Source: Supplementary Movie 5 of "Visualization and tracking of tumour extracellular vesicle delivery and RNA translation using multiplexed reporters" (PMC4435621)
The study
The authors build fluorescent and bioluminescent reporters to label extracellular vesicles and their RNA, and use them to follow vesicles from tumour and other cells in culture and in living mice.

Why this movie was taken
It is part of a test of whether tumour-derived vesicles can be imaged in tissue. EL4 mouse thymoma cells stably expressing PalmGFP (green; GFP with a palmitoylation signal, which labels cell membranes and vesicles derived from them) were implanted in a dorsal skinfold chamber on a C57BL/6 mouse and imaged 9 days later, under anaesthesia, by multiphoton intravital microscopy. Host cells carry no label. This single panel is a magnified section of a recording at the border between tumour parenchyma and stroma. Each frame is a maximum intensity projection of 11 optical sections 4 µm apart (40 µm in total). The printed clock (min:s) runs from 00:00 to 17:00; frames seem to be about 15 s apart (inferred). Scale bar 5 µm. A white circle drawn by the authors appears at 14:15.

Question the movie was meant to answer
How do small PalmGFP-labelled objects behave over time in this region of the tumour?

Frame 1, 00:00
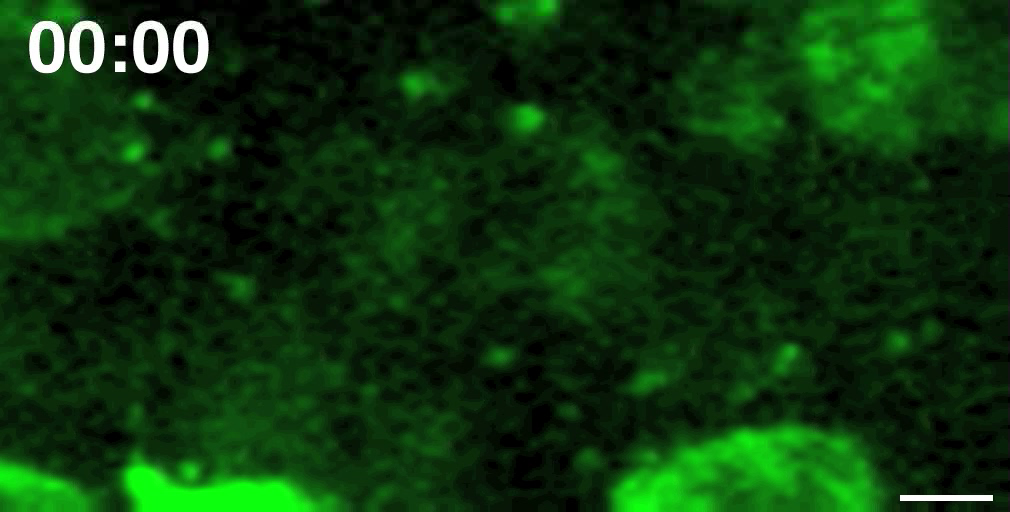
The tumour at its stromal border consists of EL4 lymphoma cells lying among host cells and matrix that carry no label and so appear dark. Palmitoylation anchors PalmGFP to the inner face of the tumour cells' membranes, so anything that buds from those membranes should carry the label. From other work, tumour cells release exosomes from multivesicular bodies and larger microvesicles from the plasma membrane, and dying cells shed fragments; neighbouring cells can take these up. The recording asks whether such material can be seen in living tissue, and whether it stays put, drifts or is carried along.

At the start, several tumour cells border a mostly dark gap. One large cell, at least 14 µm across, has a brighter rim than interior, as expected for a membrane label, while dimmer, hazier cells probably express less or lie deeper. About a dozen separate puncta sit in the gap or beside cells, including three near a dim cell and one against the edge of a very bright cell. They look about 1–2 µm wide, but blur enlarges small objects, so size cannot separate vesicles from larger fragments. Some could be cell protrusions seen end-on, or material inside unlabelled host cells, and the projection merges 40 µm of depth. One frame cannot show movement or release.

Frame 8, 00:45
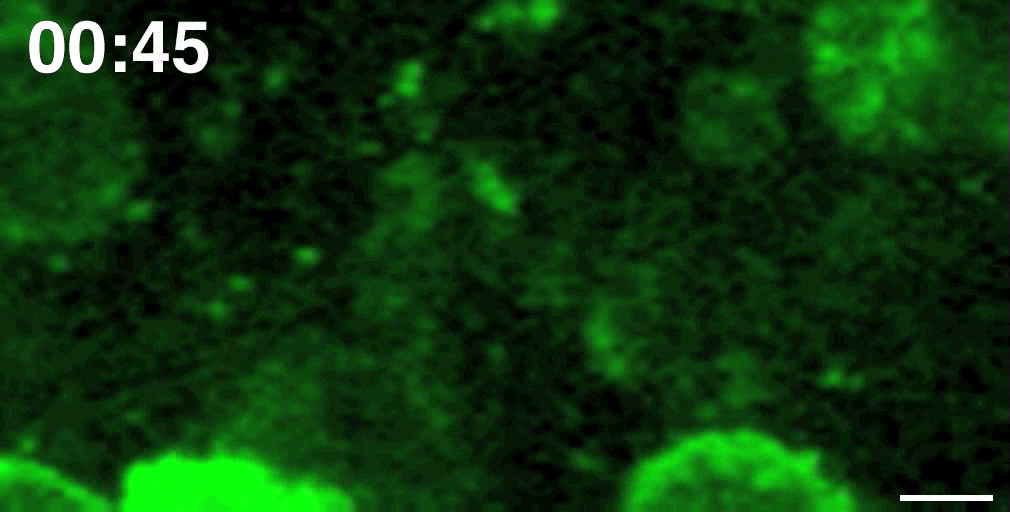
The labelled material is behaving as two populations: some puncta are held in place while others move through the gap. One bright punctum shifts about 4 µm within a minute, mostly in the last 15 s, and goes from round to elongated. A hazier body nearer the large rimmed tumour cell condenses, then moves about 3 µm away from the first punctum. Meanwhile at least three puncta keep their positions, and the large tumour cells stay put, so whole-tissue drift cannot explain the motion.

The fixed puncta are probably caught in matrix or attached to or inside unlabelled cells. The movers could be free fragments in interstitial fluid, since a micrometre-sized particle could diffuse this far in watery fluid, or cargo carried by a host cell. Stretching may be real deformation or smearing during the optical stack. The three puncta by the dim cell rearrange too quickly to match individually. The very bright cell's edge spreads and its adjoining punctum is no longer distinguishable, but uptake or fusion is not shown.

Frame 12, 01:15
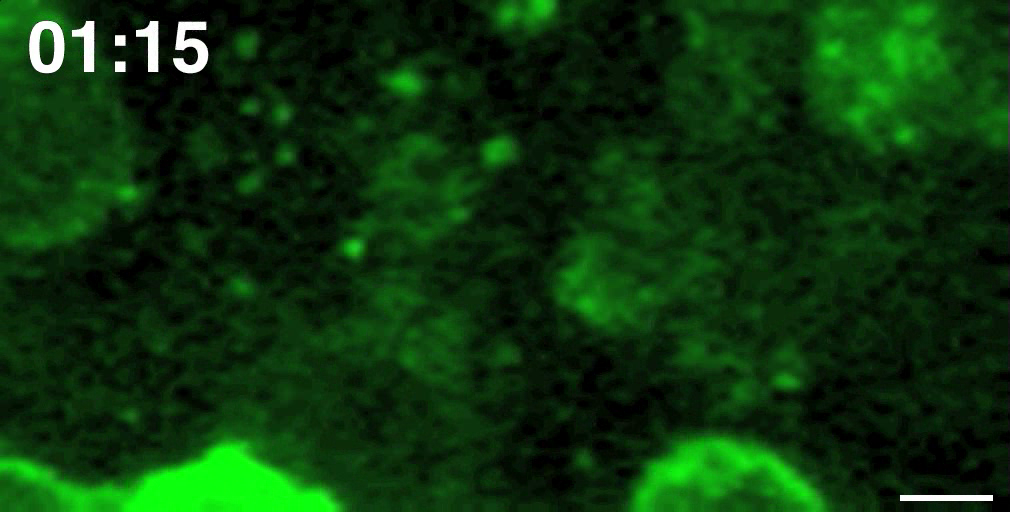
The mobile material keeps moving, but without a steady course, which fits jostling or irregular transport better than flow in one direction. The elongated punctum becomes compact, shifts about 1 µm, then moves over 2 µm another way in the next 15 s, while at least two others hold position to within about 0.5 µm, presumably tethered. The hazier body that I described as condensing now spreads into a rounded structure 5–6 µm across, brighter along one side. It is too large for a vesicle, and is more likely a cell edge, a large bleb or fragment, or labelled material in a host cell.

About five puncta become visible near the large dim cell within 15 s. They could have entered the sampled depth or share an unlabelled host cell; release is not shown. The tumour cells themselves remodel: the very bright cell's flat edge draws into a peak, and the rimmed cell's flank pulls in by roughly 1–2 µm, probably reflecting cortical activity, though slight depth shifts could contribute.

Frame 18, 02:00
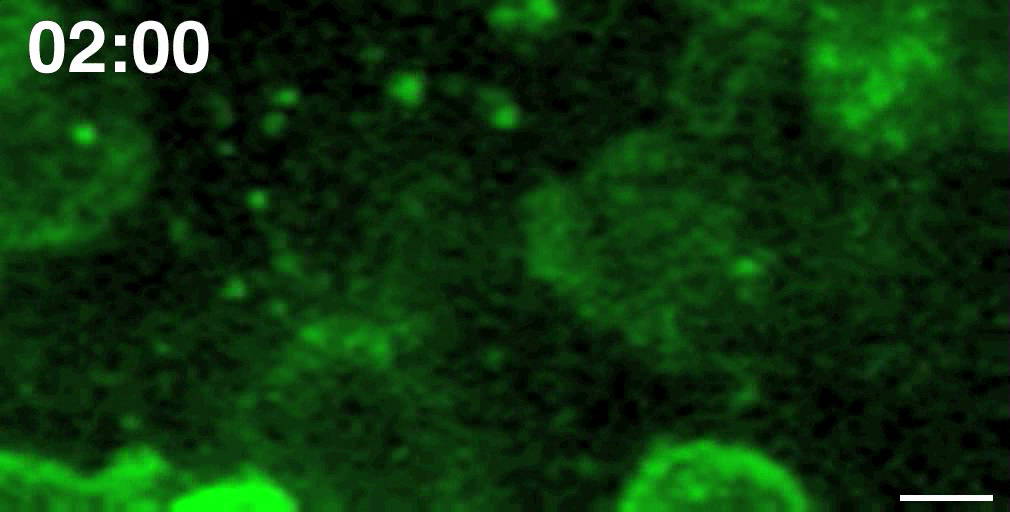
The tumour cells themselves are moving and reshaping at this border, so some of the hazy labelled material is cell body rather than shed vesicles. The rounded structure I thought might be a bleb or fragment now looks like the brighter margin of a dim cell about 12 µm across; that margin advances roughly 3 µm in 45 s, a pace plausible for a motile lymphoid cell, though the rest of its outline may be rising into the sampled depth. The very bright cell pulls back, while a blunt lobe forms on its neighbour, probably through cortical contraction and protrusion.

Among the puncta, two keep their places within about 0.5 µm, which argues against tissue drift. One bright punctum, if correctly matched, travels about 5–6 µm in successive steps toward the large dim cell, more directed than the earlier jostling; local flow or host-cell transport could do this. Another punctum lies over that dim cell, but the projection cannot distinguish uptake from overlap.

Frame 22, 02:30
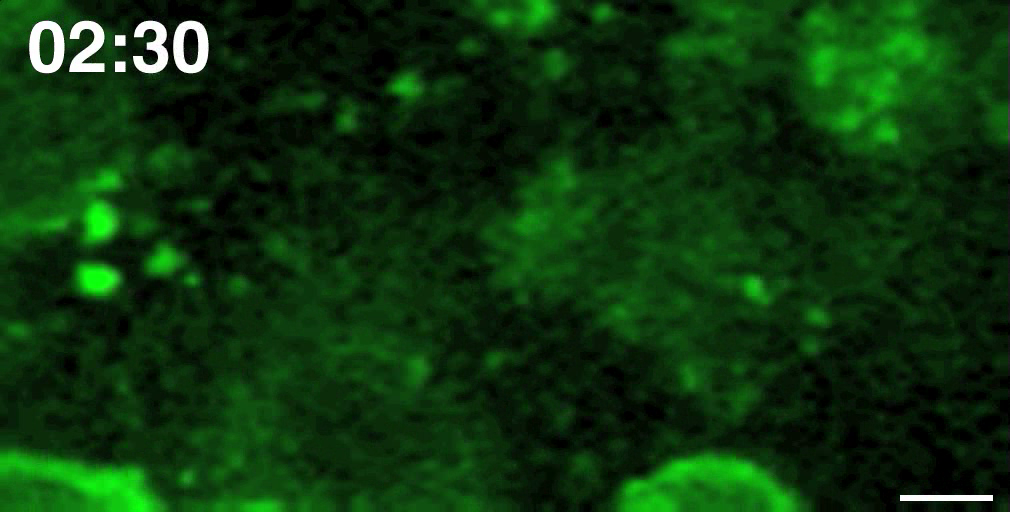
Strongly labelled fragments have entered the gap within seconds, so transport through this region is faster than the earlier jostling suggested. At 02:15 a punctum about 2 µm wide, far brighter than its neighbours, appears at the edge of the imaged field beside the bottom-left tumour cell. By 02:30 it has gone, and two similarly bright puncta 3 µm apart, plus a dimmer one within about 4 µm, sit beneath the large dim cell. If the first became one of these, it travelled roughly 8–11 µm in 15 s, which favours local flow, a moving host cell or a shared carrier. Another candidate is the punctum over the dim cell, which elongates and shifts about 2 µm toward that site, although it is much dimmer.

The very bright cell withdraws from view over the same interval. It could have shed such richly labelled material, but no budding or connecting strand is seen. Arrival from outside the field is at least as likely, because the paper's wider recording of this region shows a second bright body just beyond the field edge at the same moment. The neighbouring lobe flattens, so it was probably a transient protrusion. A punctum across the gap stays fixed, arguing against wholesale tissue displacement.

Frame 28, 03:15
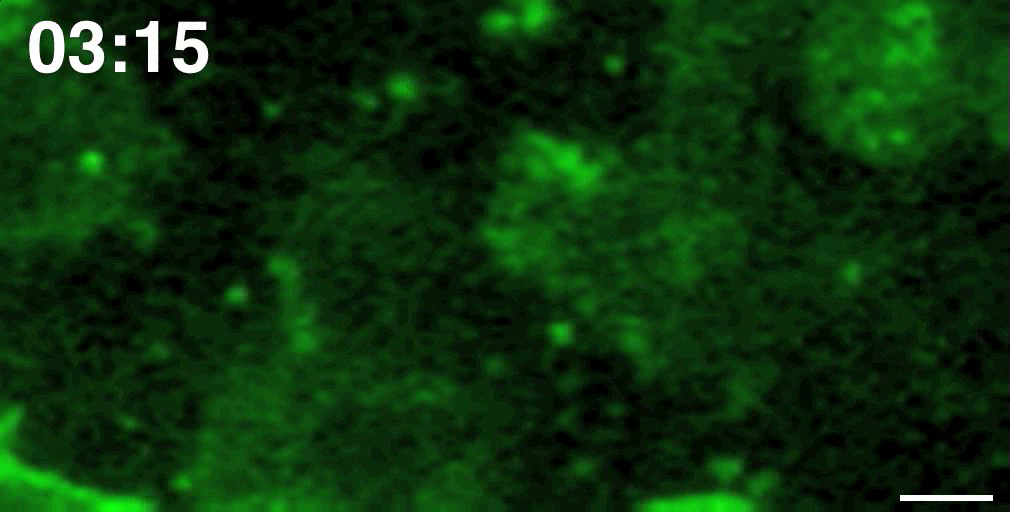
The two bright fragments beneath the large dim cell travel through the gap as a linked pair, covering about 14 µm by 02:45 and another 8 µm or so by 03:00, then leaving the field. They turn relative to each other but stay roughly 2.5–3.5 µm apart, so independent diffusion is very unlikely. An unlabelled host cell could be carrying both, although roughly 0.5–0.9 µm/s exceeds typical leukocyte crawling in tissue; fluid flow carrying a single joined fragment is also plausible. A fixed punctum keeps its place as they pass within about 3.5 µm, so any current is local or that punctum is firmly held.

Another punctum remains over the dim cell within 1–2 µm, suggesting attachment, uptake or overlap, and making it a less likely source of the pair. Meanwhile, the central cell's margin brightens along one side, probably as membrane folds or rises into the sampled depth. The rimmed cell recedes about 2 µm, and two small puncta appear beside it; shedding is possible but not shown.

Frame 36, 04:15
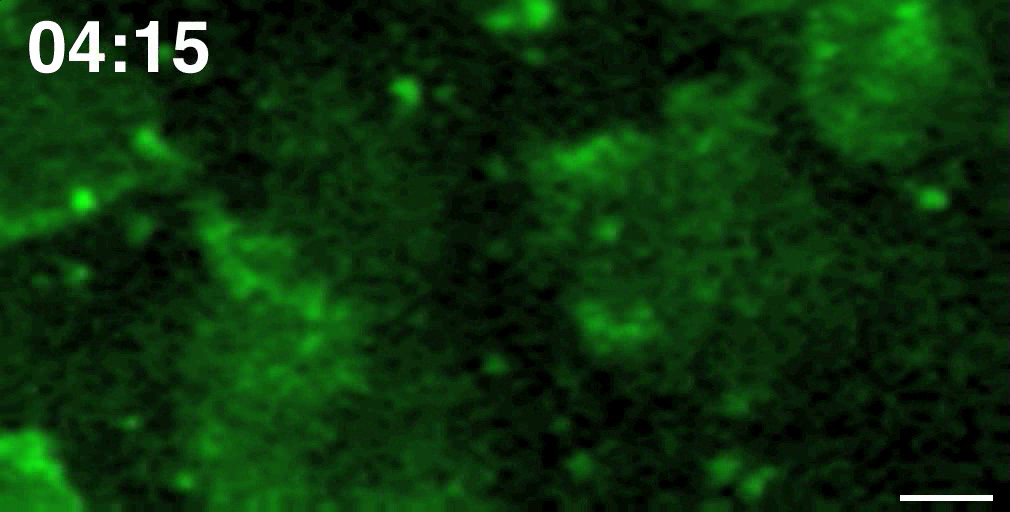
The tumour cells dominate this interval by changing shape: one hazy cell pushes a pointed, brighter margin about 5 µm toward the neighbouring dim cell in a minute, fast but plausible for a lymphoid protrusion, probably driven by actin. A small punctum in its path stays put until the margin reaches it and it can no longer be told apart; contact or overlap is likely, uptake is not shown. The bottom-left cell draws its thin edge in by roughly 4 µm and thickens, suggesting contraction.

Some puncta move with cells rather than freely. One beside the central cell travels about 7 µm in steps across that cell's outline, then can be matched only to a dimmer spot; being carried on the cell surface or passing at another depth would both fit. The punctum over the dim cell shifts to its sharpening corner, and a second bright one appears on its lower margin. That weakens simple immobile attachment. Several puncta elsewhere hold position, arguing against tissue drift.

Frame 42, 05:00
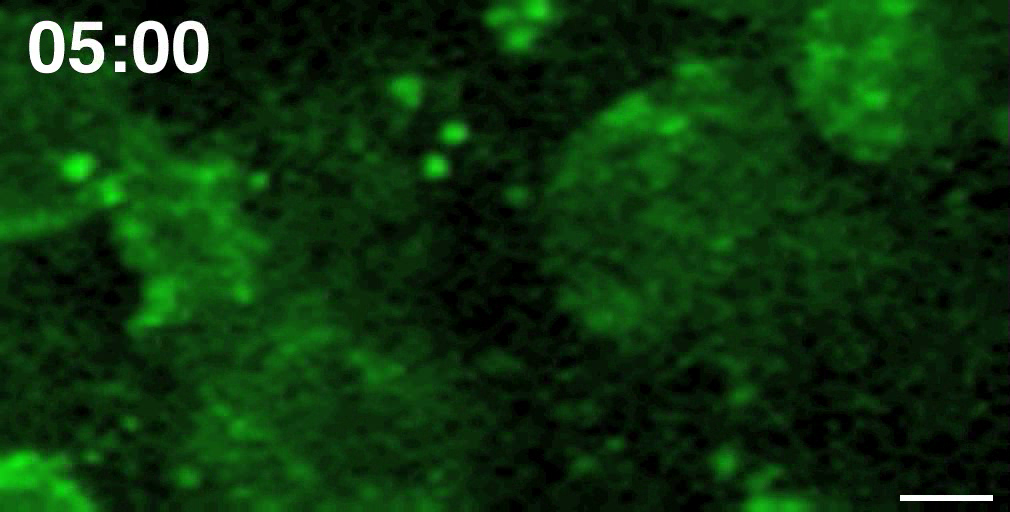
The hazy tumour cell's advancing margin broadens from a point into a folded sheet about 7 by 10 µm, which moves roughly 4–5 µm in 45 s up against the large dim cell. Parallel bright folds at 04:45 and two prongs at 05:00 suggest an actin-driven, ruffling lamella, because folded membrane stacks PalmGFP. The body behind it dims and the link is no longer clear, so a second thin cell sliding through the sampled depth is also possible.

Across the gap, the central cell's bright patches give way to a smoother, rounder outline about 14 µm across, through rounding up or rising into the sampled depth.

Two puncta appear in the gap at 04:45, then move to lie about 2 µm apart, the brighter covering roughly 4–5 µm if correctly matched. Their spacing halves, so unlike the earlier pair they are probably not rigidly joined. A punctum a few micrometres away stays fixed, again implying local transport. Puncta at the lamella's contact with the large dim cell shuffle back and forth, but transfer is not shown.

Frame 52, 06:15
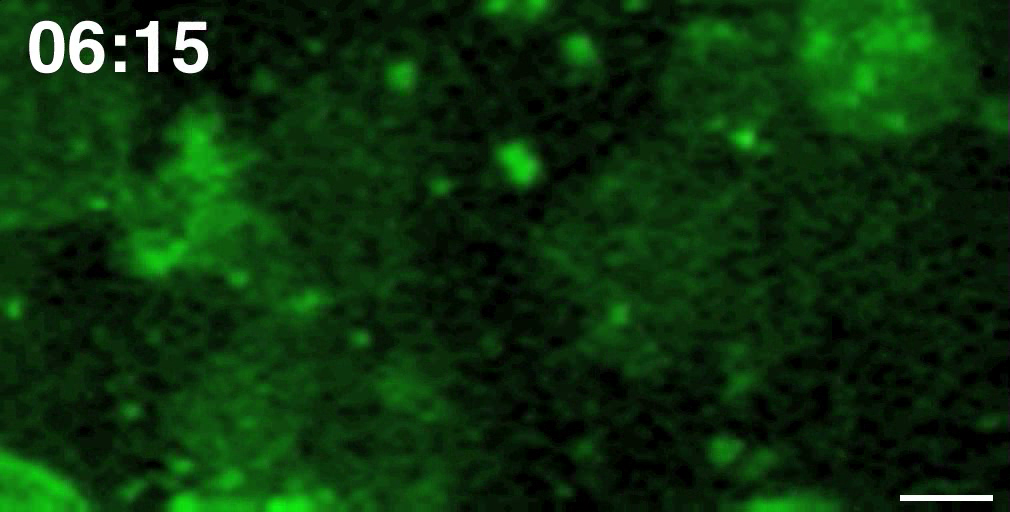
Transport across the gap now looks directional: two sets of bright PalmGFP-labelled bodies head toward the central tumour cell, and one passes over it, while nearby puncta stay put. A punctum at the corner of the ruffling lamella brightens by 05:15. By 05:45 a similar bright body lies about 3–4 µm off, and by 06:15 it has crossed roughly another 11 µm in uneven steps. This is the best candidate yet for shedding from a cell edge, but no neck or tether is seen, so a passing fragment that briefly docked remains possible.

The pair from 05:00 closes to about 1.5 µm by 05:15, then probably continues as the doublet over the central cell's margin and beyond. That weakens my view that they moved independently. Shared direction favours interstitial flow, though unlabelled host cells could carry both. Passing over the cell without stopping argues against stable uptake.

Meanwhile the lamella contracts into bright folds, and the central cell's outline fades, probably by leaving the sampled depth.

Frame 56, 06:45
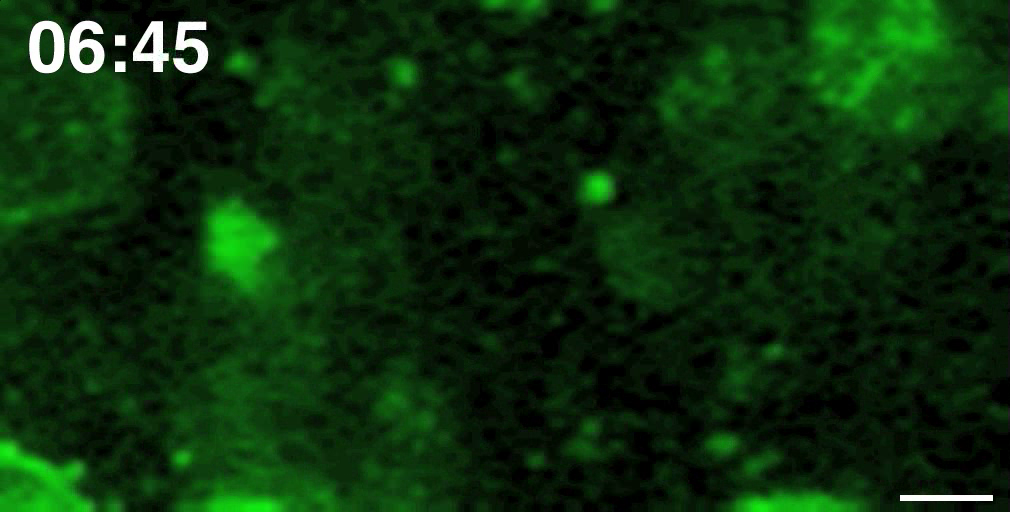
The ruffling tumour-cell lamella now collapses away from the large dim cell, probably because its actin network contracts and adhesion is lost. At 06:30 its folds still span about 7 µm. By 06:45 they have become a compact, brighter body about 4 by 5 µm, with a dark gap of roughly 4 µm where the contact had been. Bunched membrane would concentrate PalmGFP in this way. Faint signal trails behind it, so it may still be joined to a cell; detachment as a large fragment is possible but not shown.

The bright body that earlier left the lamella's corner moves about 5 µm by 06:30, where it resolves as a doublet. It then shifts back by about 1.5 µm and appears as one round body beside the central cell's remaining margin. Docking or an obstacle could stop it, and rotation or merging could hide its second part. So small a reversal could also be rotation of the doublet, but the halt weakens my reading of steady directional flow; an intermittent current or host-cell transport still fits. The central cell itself shrinks to a small cap, probably as it sinks out of the sampled depth. Puncta elsewhere stay within about 0.5 µm, so the tissue is not drifting as a whole.

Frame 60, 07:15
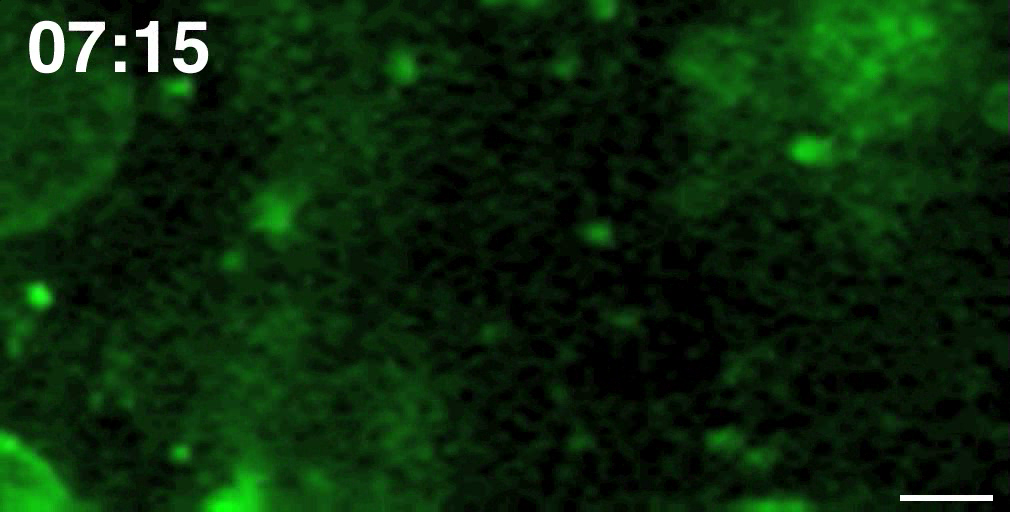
The bright gap body resumes its journey, so its stop at 06:45 was at most a brief pause and net directional transport regains support. By 07:00 two bodies lie about 5 and 8.5 µm farther on, 3.5 µm apart; by 07:15 one elongated body sits at the lower edge of the bright tumour cell on the far side of the gap. If they are the same doublet, separating and realigning argues against a rigid fragment. Local flow or a host-cell carrier both fit. Other puncta stay fixed.

The central cell all but vanishes over the same half minute: its last cap shrinks from about 5 to 3 µm and is gone or nearly so by 07:15, most simply because the cell sinks out of the sampled depth.

The collapsed lamella shrinks from about 4–5 to 2 µm and dims as it moves away from the large dim cell, through retraction or leaving the sampled depth. The small punctum left within its former footprint holds the place of the anchored punctum that the lamella had reached earlier, so it is more likely that same body uncovered than a freshly shed remnant.

The large dim cell gains a smoother, rounder outline, probably as cortical tension evens out. A bright punctum with a dimmer companion appears beneath it at 07:00, then moves about 2 µm away; its source is unseen.

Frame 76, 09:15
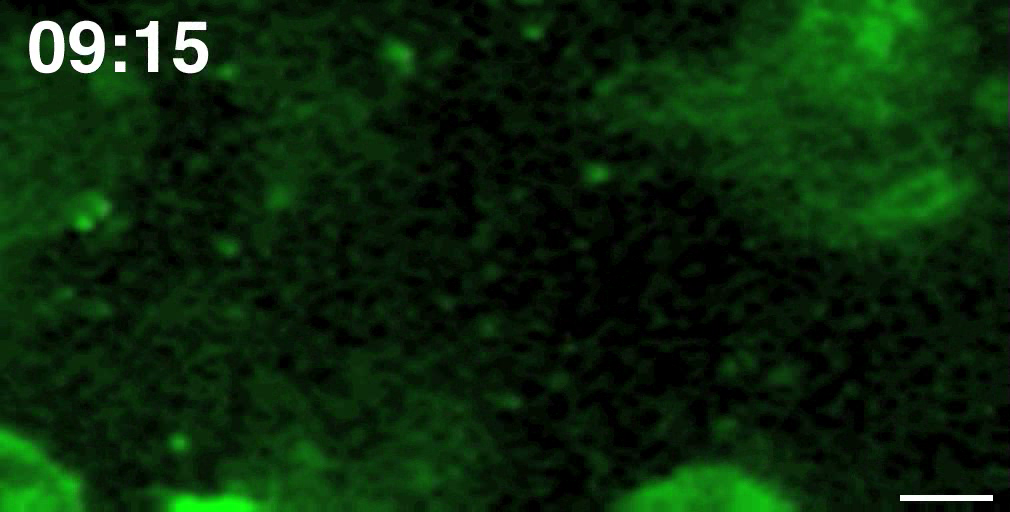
A tumour cell emerges beneath the bright cell on the far side of the gap, replacing the central cell as the active neighbour there. It is continuous with a hazy cell that already lay against the bright one, and about 10 µm from where the central cell faded, so it is probably a different cell. A 5 µm bright band appears at its lower margin by 08:00, broadens by 08:15 as the margin gains about 2 µm, then becomes a loop of folded edge by 09:15. Ruffling probably stacks the PalmGFP-bearing membrane, though the cell may also be rising into the sampled depth.

The gap body slides about 4 µm along this site by 07:45. It then either spreads into the band or leaves as the bright body about 8 µm away at 08:00, so uptake is not established. Another punctum crosses the same cell by about 6 µm and is gone by 09:15, again arguing against stable capture. One lingers beside the large dim cell for about a minute, then probably reaches its fading edge as a doublet, which suggests weak attachment.

At the lower border a tumour cell pushes in, mainly after 08:15, where the rimmed cell had receded; it is probably the same cell returning. Anchored puncta share a shift of roughly 0.7 µm, so slight tissue drift does occur, but too little to explain these movements.

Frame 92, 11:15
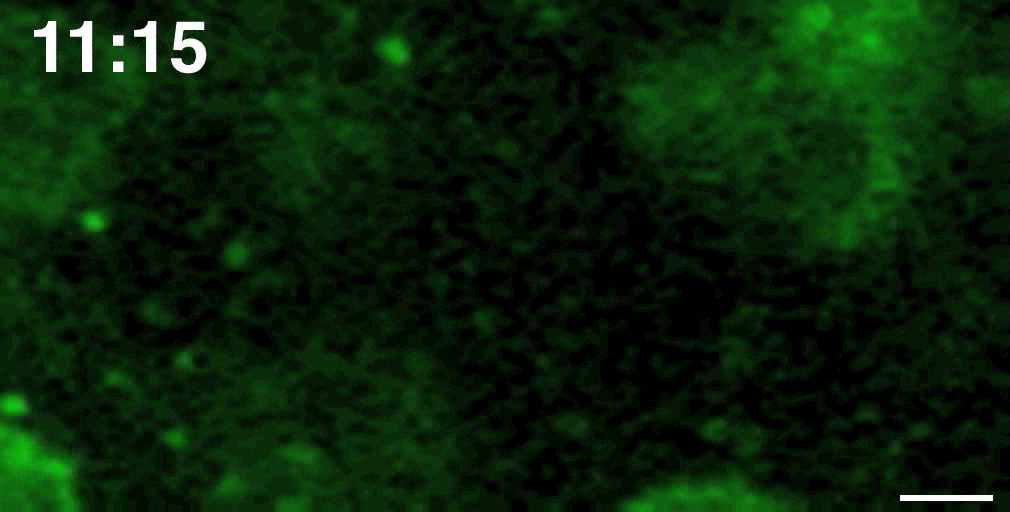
The doublet at the large dim cell's edge breaks away but comes back, so if it is one body throughout it is probably confined beside the cell rather than swept off. It moves about 3 µm out by 09:45, then wanders in changing directions by about 1–4 µm per step, becomes a single round body by about 10:30, and ends within about 1 µm of its start. Eight such steps taken freely would be expected to carry it roughly twice as far as any one of them, so a flexible tether or Brownian motion in a small fluid pocket fits better. A neighbour stays within roughly 1.5 µm, suggesting firmer anchorage.

In the open gap, transport remains intermittent. Two bright bodies near the far-side cell are 3 µm apart at 10:00, converge by 10:15, separate again by 10:45, then probably travel about 10 µm in 15 s; one can be followed for another 15 s before both are lost by the end of the interval. Such a burst favours local flow or a shared carrier over free diffusion.

The far-side cell's folded loop disperses, supporting transient ruffling; on its gap-facing side a thin, curved, then forked edge appears before the margin withdraws about 4 µm. A bright punctum appears beside the bottom-left cell, its source unseen.

